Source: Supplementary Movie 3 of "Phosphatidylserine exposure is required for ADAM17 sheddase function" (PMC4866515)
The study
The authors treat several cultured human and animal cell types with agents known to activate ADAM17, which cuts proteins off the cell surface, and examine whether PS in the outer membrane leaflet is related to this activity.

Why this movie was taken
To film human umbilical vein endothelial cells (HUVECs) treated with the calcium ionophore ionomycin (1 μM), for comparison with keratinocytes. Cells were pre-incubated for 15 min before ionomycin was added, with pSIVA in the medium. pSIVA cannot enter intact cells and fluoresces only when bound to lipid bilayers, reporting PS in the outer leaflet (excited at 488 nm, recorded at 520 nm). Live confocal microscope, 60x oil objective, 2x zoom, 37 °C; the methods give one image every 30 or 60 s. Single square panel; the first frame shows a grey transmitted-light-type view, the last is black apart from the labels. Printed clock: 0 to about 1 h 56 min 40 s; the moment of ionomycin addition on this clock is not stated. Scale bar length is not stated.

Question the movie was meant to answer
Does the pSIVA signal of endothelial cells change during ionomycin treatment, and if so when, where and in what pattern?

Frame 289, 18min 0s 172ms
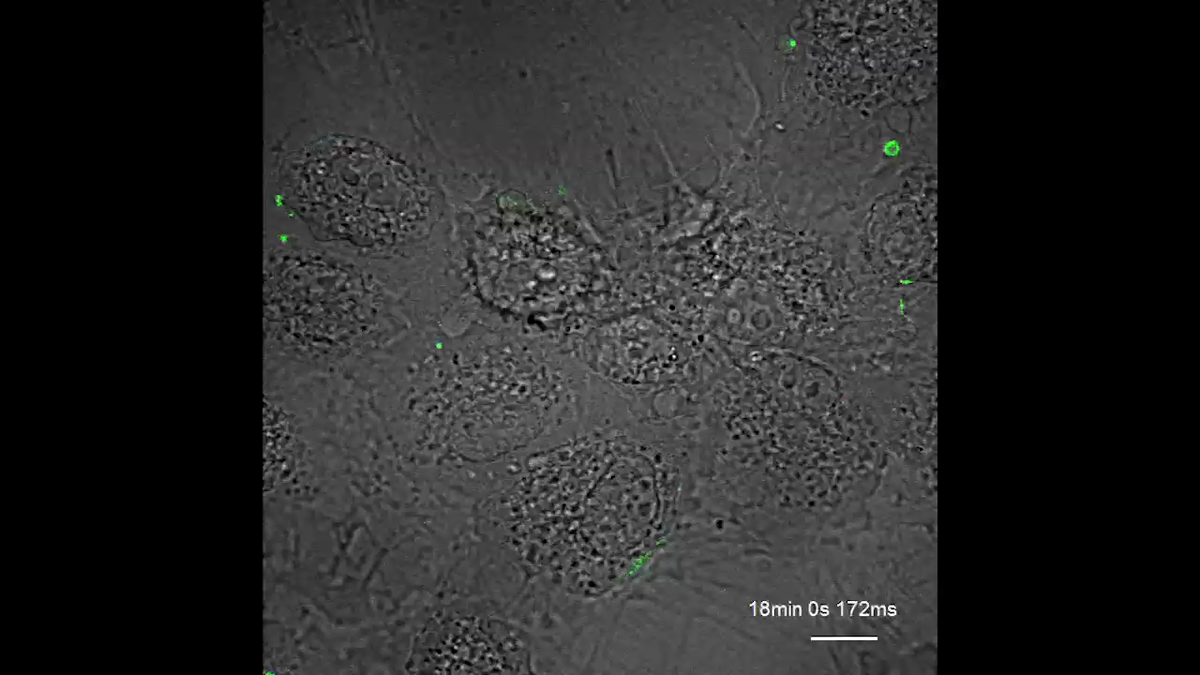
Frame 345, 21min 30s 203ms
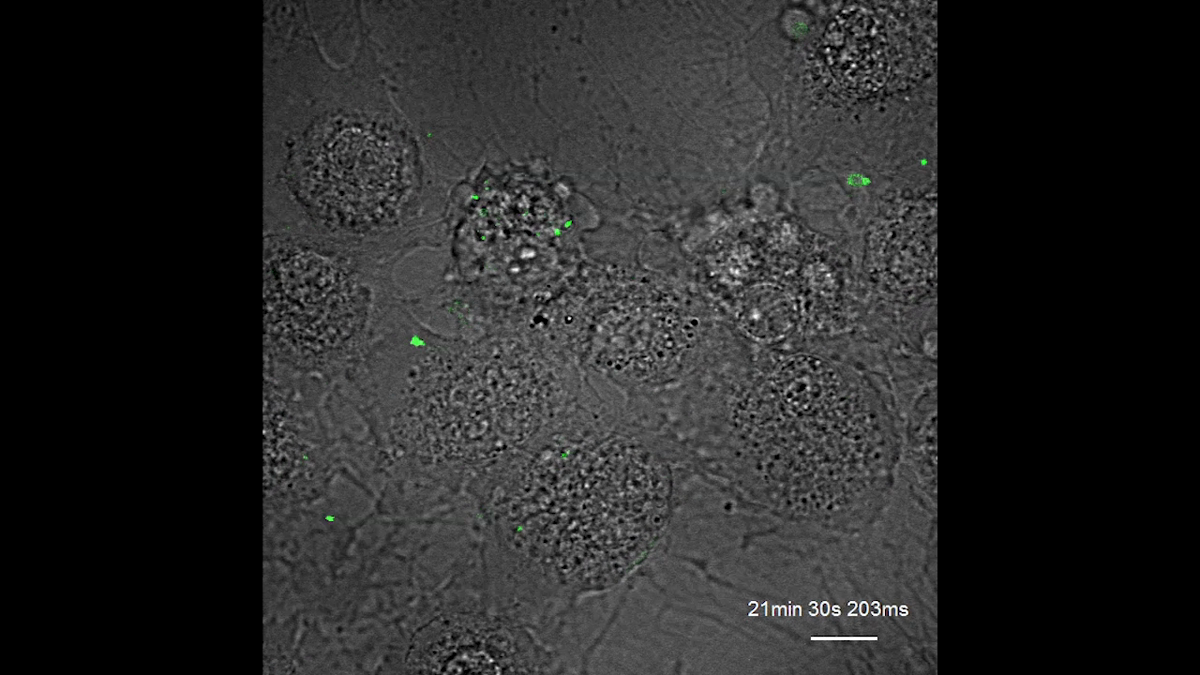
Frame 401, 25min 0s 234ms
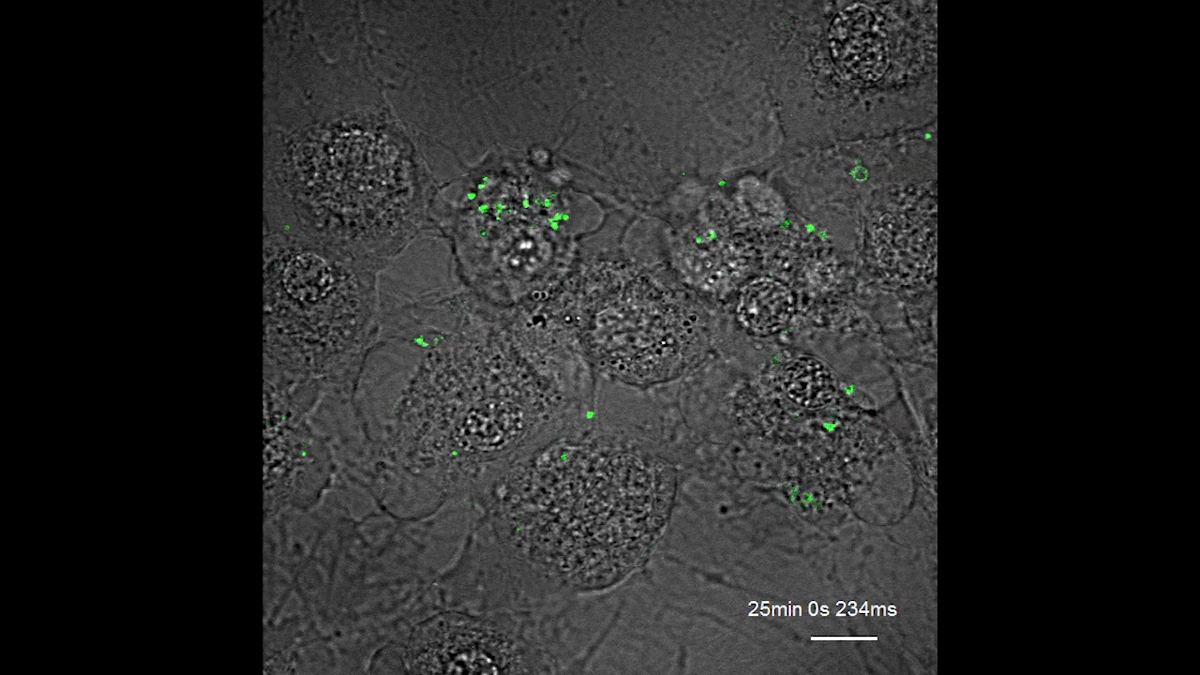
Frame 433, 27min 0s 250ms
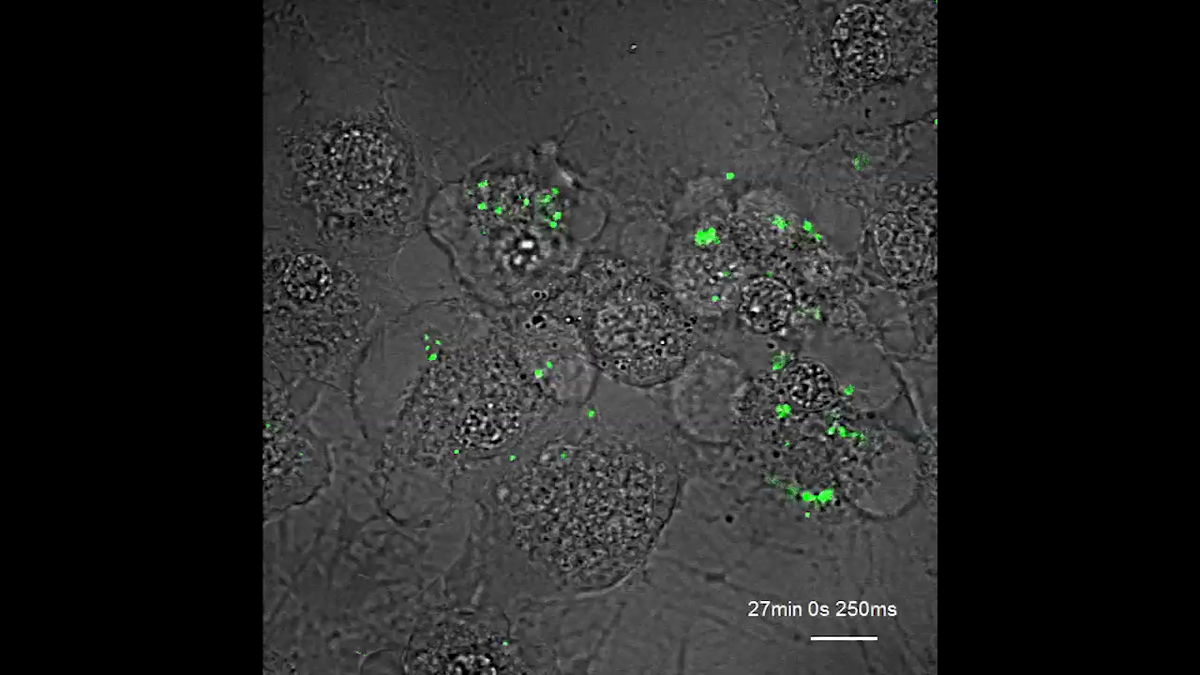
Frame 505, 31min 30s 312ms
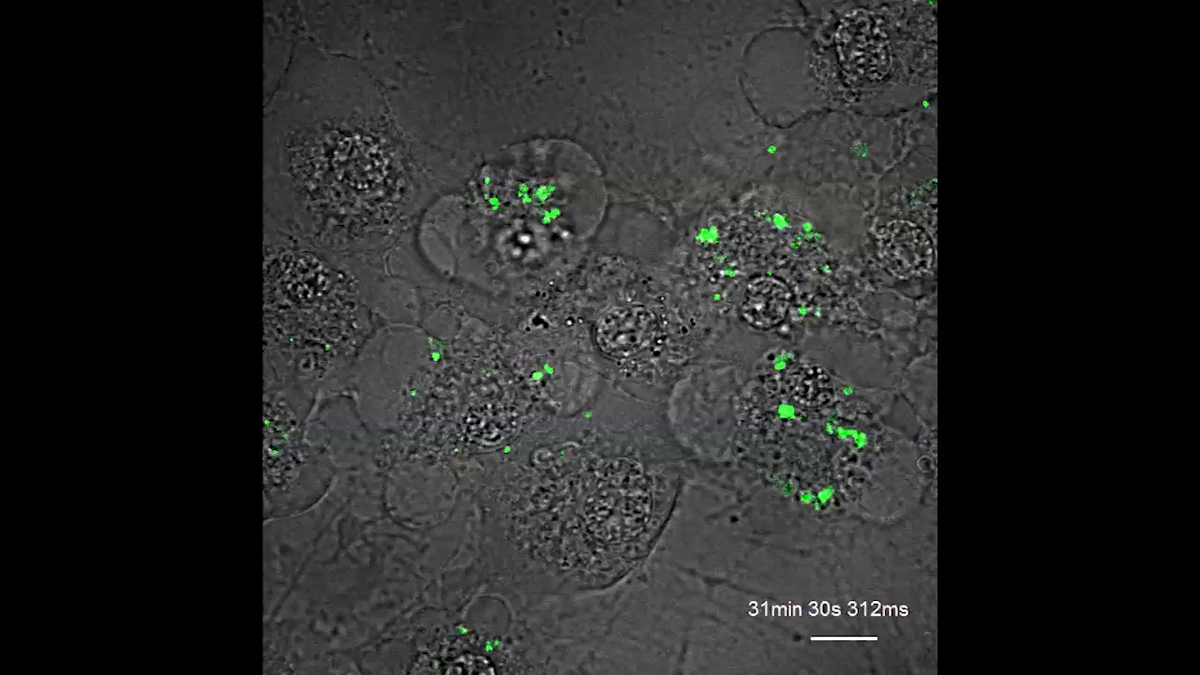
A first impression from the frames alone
The first transient PS patch and the later bright PS focus lie at about the same place on one cell. Seen: the large lower cell shows a marginal pSIVA patch at about 16.5-20 min, among the first clear signals. It is largely gone by 21.5 min, and the cell stays almost unlabelled while it swells. A new spot at about 50 min then grows into one of the brightest foci, and by eye it sits within a few pixels of the early patch. The notes treat these as separate events. Inference: the membrane may keep a site prone to scrambling (an adhesion, a scramblase cluster or a repaired lesion) through about 30 silent minutes. A retraction fibre or remnant fixed to the substrate could also keep the place constant. The early loss occurred before the general fading phase, so it is also a candidate for real PS retrieval.

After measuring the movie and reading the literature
Lost surface-lipid signal returns at the same edge
In one endothelial cell given a calcium-raising drug, a short stretch of the edge briefly showed the lipid phosphatidylserine, lost the visible signal for about 25 minutes, then showed it again at that stretch, starting partly on a small tag just outside the cell.

Not tested, and not testable here: the cause. There is no adhesion, membrane or scramblase marker, no z-stack, and only one suitable cell.

Ionophore raises calcium and lets phosphatidylserine (PS) reach the outer leaflet. The question is whether a cell does this twice at one place.

In 1 of 1 cell with a clear early edge patch, the observation holds. On the lower-right margin of the large lower cell, pSIVA appears at 16.5-17 min and falls below about a fifth of its peak by 21.5-22 min, with traces to about 26 min. The site reads zero in nearly every image from 31.5 to 41.5 min while the cell swells. Signal rises above background at 47 min and becomes this cell's brightest focus. Drift is at most 1.5 px. The early patch covers 4.4% of the perimeter and the late focus lies in that arc. Rotation tests give P = 0.02-0.04 for the early part of the return, but 0.11 for all late labelling, and in one window the best alignment is elsewhere. Only 1 of 2 persistent early spots in the field was relabelled, which is not significant. Chance remains a serious rival.

Closer inspection changes the meaning. The early patch lies just inside the edge. The late focus has one part on the edge and one 8-9 px along the outward normal, beyond it. The outer part sits on a small tag seen in transmitted light from about 20 min, where fibres meet the margin and the edge is drawn to a point. A tethered margin that holds the place constant is the simplest account; that these are retraction fibres is inference. A standing scramblase cluster or repaired lesion is not needed.

The early loss is not global bleaching, since neighbouring regions brightened then. But the cell was rounding, focus was changing, and about 90% of green pixels are clipped to zero. PS retrieval is possible, not shown.

Two other HUVEC rims fade five- to six-fold and brighten in place without reaching zero. Of 42 mid-phase spots, 12 coincide with late label (13% expected) and 30 do not. One of four other movies has a visible similar case, in PSA3 cells without ethanolamine. Cell types cannot be compared, because every HUVEC return starts after the other movies end.

The paper says only that the endothelial pattern looked distinct; no figure shows it. Ionophore-driven endothelial exposure is known, and the nearest opened paper reports pSIVA hotspots at fixed structures in neurons. What remains is a modest single-cell extension.

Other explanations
1. Chance, about 25%. For: n = 1 cell, nominal P 0.02-0.04, P = 0.11 for all late labelling, about five late foci, 1 of 2 early spots relabelled, late labelling finally covers most of the perimeter. Against: brightest focus, tight overlap, largest on-off-on group.
2. A lasting scrambling-prone membrane site (scramblase cluster, adhesion domain, repaired lesion), about 15%. For: same 4.4% arc, with an edge component. Against: the first strong late signal is largely outside the edge; no marker; one cell.
3. Unrelated debris or a detached remnant, about 5%. Against: drawn-out edge and adjoining green tracks; physical connection is not proven.
Cause of the EARLY LOSS, separate and unresolved: bleaching or a global gain change is disfavoured, since neighbouring regions rose in the same minutes (frames 313-401) and another punctum on this cell rose. Edge defocus does not explain the later gap, as the edge is sharp at 37-48 min without clear green (slope 11-22). But the cell rounds and focus changes at 16-20 min, and edge slope is low then (3.5-12), so movement out of the optical section, shedding, endocytosis and PS retrieval cannot be separated.

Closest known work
Nearest opened: PMC13392023 (passages). Same: pSIVA hotspots at fixed structural places (dendritic branch points, spines), and pSIVA released when PS is flipped back. Differs: neurons, no ionophore; no loss and return at one cell-edge site in the passages read. What is left as new: one HUVEC edge arc labelled, dark for about 25 min, labelled again.
PMC4866515 (passages; source): transient and oscillating PS exposure; no single site followed.
PMC10231993 (passages): TMEM16E and TMEM16F drive ionophore-induced PS exposure in endothelial cells; no single-site time course in the passages read.
PMC6345885 (passages): ionomycin causes TMEM16F-dependent membrane expansion and shedding in Jurkat cells; whole-cell.
PMC13738708 (only a short record available): ionomycin exposes PS in nearly all endothelial cells; injury PS stays in the wounded cell.
PMC10397319 and PMC9950420 (not opened, abstracts): swellings and integrin sites on retraction fibres; not PS return.
Ten title-and-abstract searches found no report of PS returning at one endothelial edge site.

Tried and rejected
Whole-field, bottom and lower-right registration gave false jumps; only the cell-free top strip was used. The field test of early spots had only 2 spots, 1 relabelled, not significant. The cross-movie block count cannot compare cell types, since all 32 HUVEC returns begin after the other movies end. Bleaching or global gain change as the cause of early loss was disfavoured; edge defocus was disfavoured for 37-48 min only. An exact 'within a few pixels' match was rejected: centroids 12 px apart, and the late focus starts partly outside the edge. An onset at 42 min was rejected because the signal there is within background.

